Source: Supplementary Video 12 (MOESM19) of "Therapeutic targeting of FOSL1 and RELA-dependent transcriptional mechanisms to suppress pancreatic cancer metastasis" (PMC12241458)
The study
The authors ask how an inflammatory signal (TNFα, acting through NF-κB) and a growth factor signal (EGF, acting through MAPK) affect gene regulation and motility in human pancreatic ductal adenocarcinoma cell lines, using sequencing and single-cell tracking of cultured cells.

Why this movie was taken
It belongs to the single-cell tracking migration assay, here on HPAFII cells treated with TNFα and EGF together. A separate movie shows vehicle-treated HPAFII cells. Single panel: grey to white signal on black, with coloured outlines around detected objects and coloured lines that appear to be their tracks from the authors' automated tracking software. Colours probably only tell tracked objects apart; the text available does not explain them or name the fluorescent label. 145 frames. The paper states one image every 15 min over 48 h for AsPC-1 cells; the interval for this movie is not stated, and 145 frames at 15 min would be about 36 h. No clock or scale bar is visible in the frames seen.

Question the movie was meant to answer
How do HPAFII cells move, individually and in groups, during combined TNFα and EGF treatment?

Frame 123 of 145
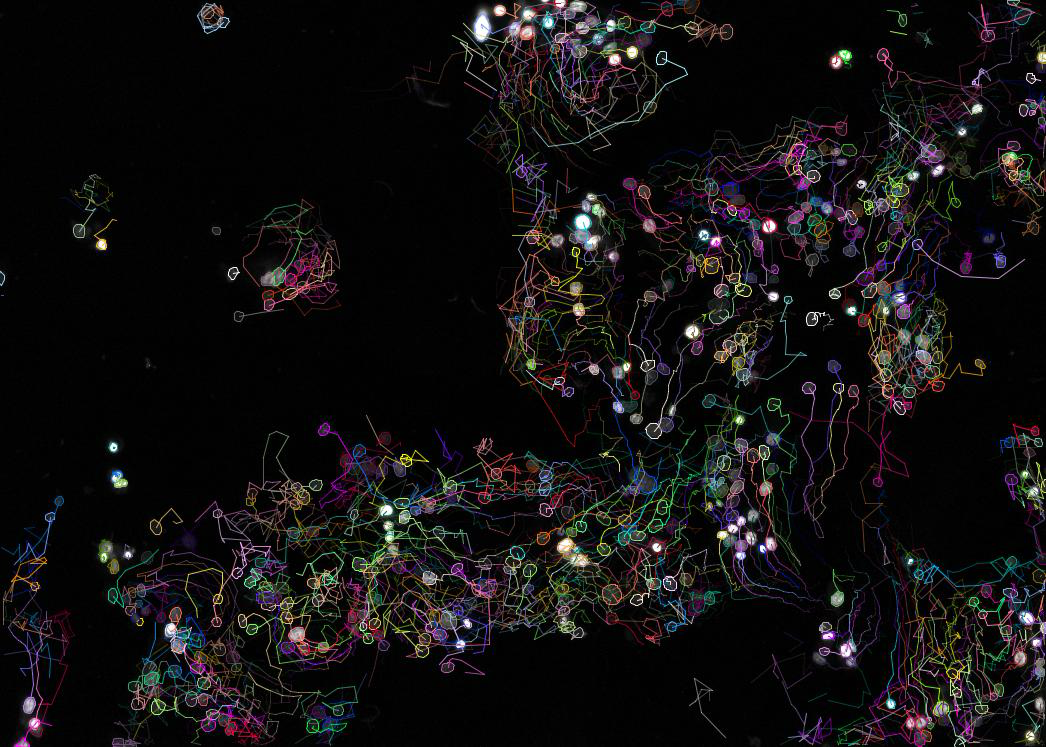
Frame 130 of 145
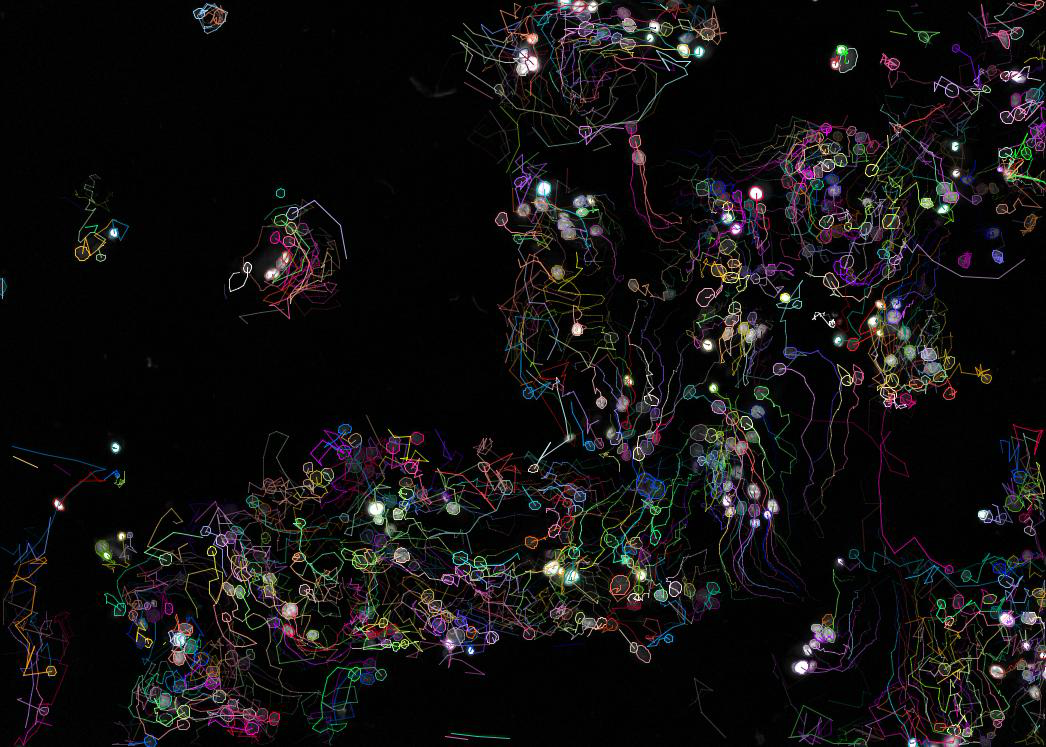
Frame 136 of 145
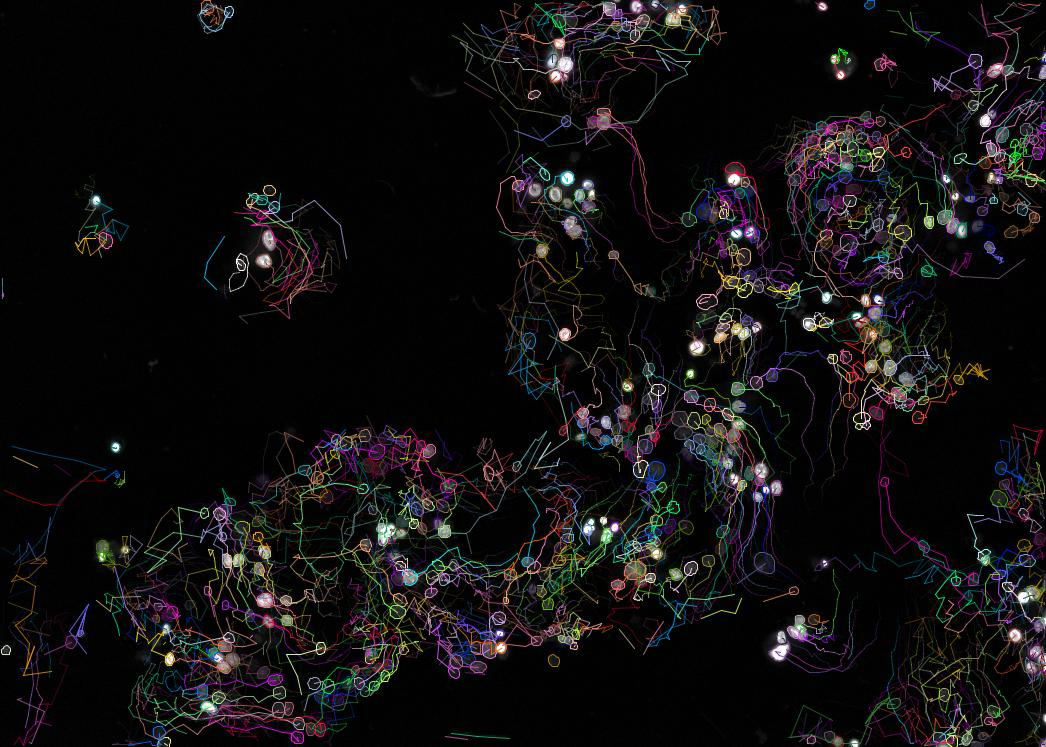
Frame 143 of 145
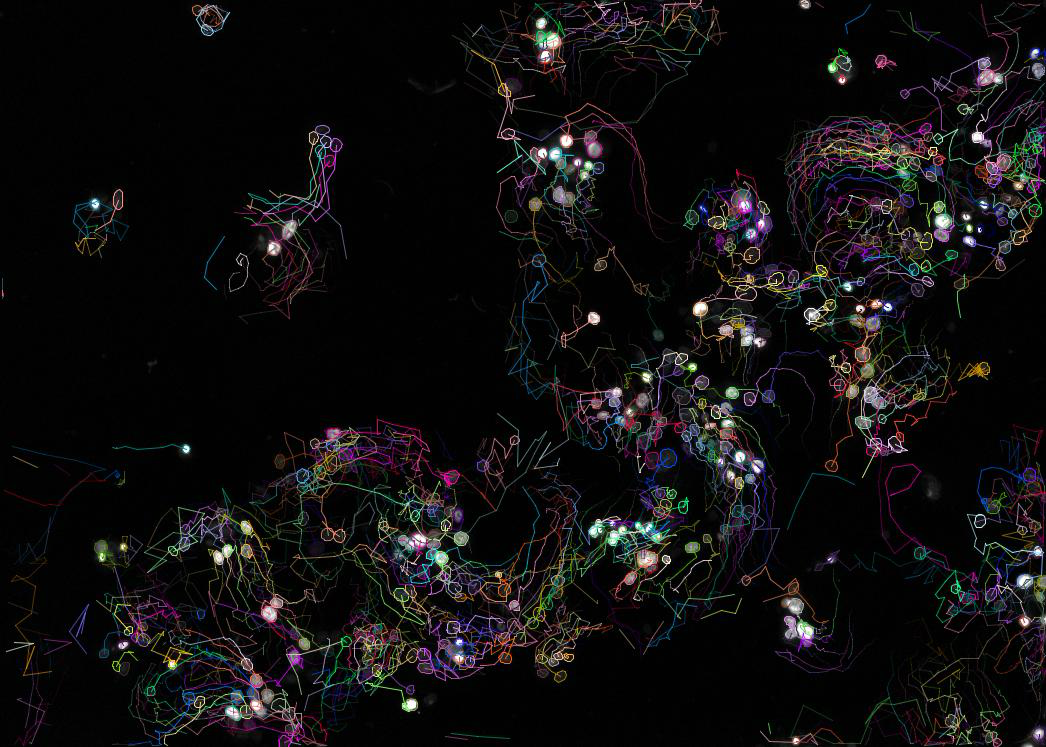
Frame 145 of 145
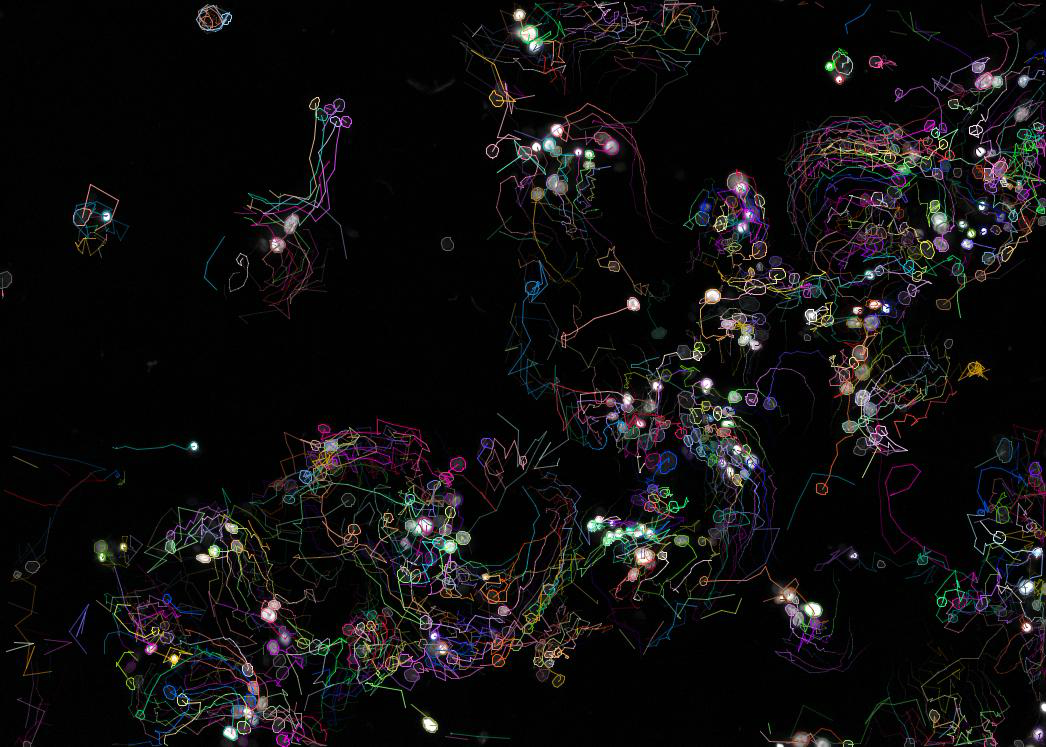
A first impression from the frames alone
A file of about six cells leaves the small cluster in an abrupt burst of speed. Seen: after rocking, about six nuclei leave together by frame 143 and keep going to frame 145, much faster than typical colony cells. Two bright nuclei stay behind and mark the old site, so local drift does not explain it. Inference: the speed-up may follow release from a tether, either the immobile bright pair or the curved edge, with stored tension or newly aligned protrusions freeing the file. Partial detachment of a cell strip is an alternative. The movie ends before it shows whether the speed lasts.

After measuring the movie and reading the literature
Small cancer-cell group turns and leaves its cluster
In one movie, about six pancreatic cancer cells that had already been moving quickly around two bright neighbours turned and travelled off together, with no clear sign that they sprang free from a tether.

Not testable here, first: the cause. The movie shows nuclei only, with one event, so tension, adhesion and drug effect on this departure remain open, and no rate in vehicle-treated cells could be measured because both automated group tests missed groups visible by eye.

The departure itself is real. In the isolated cluster, six dim, in-focus nuclei move away together from two bright ones, the separation growing from 55 to 131 px between frames 139 and 145. They travel as a compact group two to three abreast more than as a file. Bright nuclei across the field keep a median near 5 px per frame over the same frames, so drift or uneven timing does not produce it.

The account of a sudden spring from a fixed anchor fares worse. The group had moved 17-20 px per frame around the pair at frames 129-130, nearly stopped at 131, continued at 12-14, slowed to 8-9 on reversing, and had regained 15-18 from frame 137, still beside the pair. After frame 140 its steps were 21, 10, 24, 26 and 7. Acceleration therefore began before separation and no jump marks the moment of leaving. Some numbers do lean the other way: 24 and 26 are the highest steps recorded, and the mean after leaving, 17.7, is 1.3 times the mean of all twelve earlier steps, although close to the four just before (16.6). A modest speed-up is possible. Its peak falls at 104-123 px from the pair, late for recoil; the final slow step is a single point and cannot show decay. The pair is not immobile: it moves about 26 and then 24 px, the second time broadly the same way.

Elsewhere in the same movie about ten cells leave an island in frames 45-61 and crawl along a winding path at roughly 10-12 px per frame, judged by eye. Joint, steering travel thus occurs a second time in this culture, though that group was not seen circling first. I infer active collective crawling, about 75%.

The source paper reports faster HPAFII movement per cell, and Fig S2F includes the start of this group's upward track without comment in the passages read. The nearest paper opened, on freely rotating T84 carcinoma colonies, covers the circling but not the departure; migrating and shedding carcinoma clusters are also known. What is left is one example of circling turning into a run. Brightfield and counts over replicate wells are needed.

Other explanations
1) Elastic release from a tether (about 8%). For: a peak at 143-144 and a drop at 145. Against: the peak comes when the group is 104-123 px from the pair, several steps after leaving its old range (55 px); a 10 px step comes first; acceleration began before separation; the supposed anchor moves the same way. A single drop at the last frame cannot show decay.
2) Partial detachment or tearing of a cell strip, then crawling (about 13%; overlaps with the best explanation). Nuclei alone cannot show breakage or a remaining sheet.
3) Floating or convected cells (about 4%). Against: nuclei in focus, group kept together while turning, surroundings not moving alike. Brightfield was not available.
4) Drift, uneven interval or splice: not supported.

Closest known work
Nearest opened: PMC9943890 (passages): free T84 carcinoma colonies rotate without confinement. Same: collective rotation of small unconfined clusters. Differs: other cell line, no TNFa/EGF, no departing group in the passages seen.
PMC10300198 (passages): A431 clusters migrate collectively; MAP4K4 overexpression raises detachment. Differs: kinase perturbation and detaching cells rather than a cohort.
PMC12077783 (passages): model of persistent cluster migration by a cohesion gradient. Differs: simulation.
PMC3435317 (passages): HGF-induced coordinated motility in wounds. Differs: sheet.
Abstracts only, not opened: PMC5382290 (running and rotating modes of fly border cells), PMC7140442 (EGF loosens junctions in IAR-20 cells).
Left as new: one HPAFII cluster under TNFa+EGF in which a group goes from circling to a straight run.

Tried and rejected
Nearest-neighbour linking of all outlines swaps neighbours when steps exceed spacing; its population speeds were dropped. In its coherent subset, steps of 10 px or more were 197 of 3161 treated and 89 of 4587 vehicle, but the method missed this event, so no treatment claim is made. Constellation matching found only some escape steps, none of the frame 45-61 group, and did not favour the treated movie in count (steps of 15 px or more: 36 of 351 treated, 56 of 665 vehicle, many probably false). Phase correlation in two of three patches was uninformative. The first detector run gave no output.
My first draft said mean speed was unchanged and gave 12-14 px for frames 131-134; it left out the near-stop at 131 and depended on a four-step window. Both are corrected here.

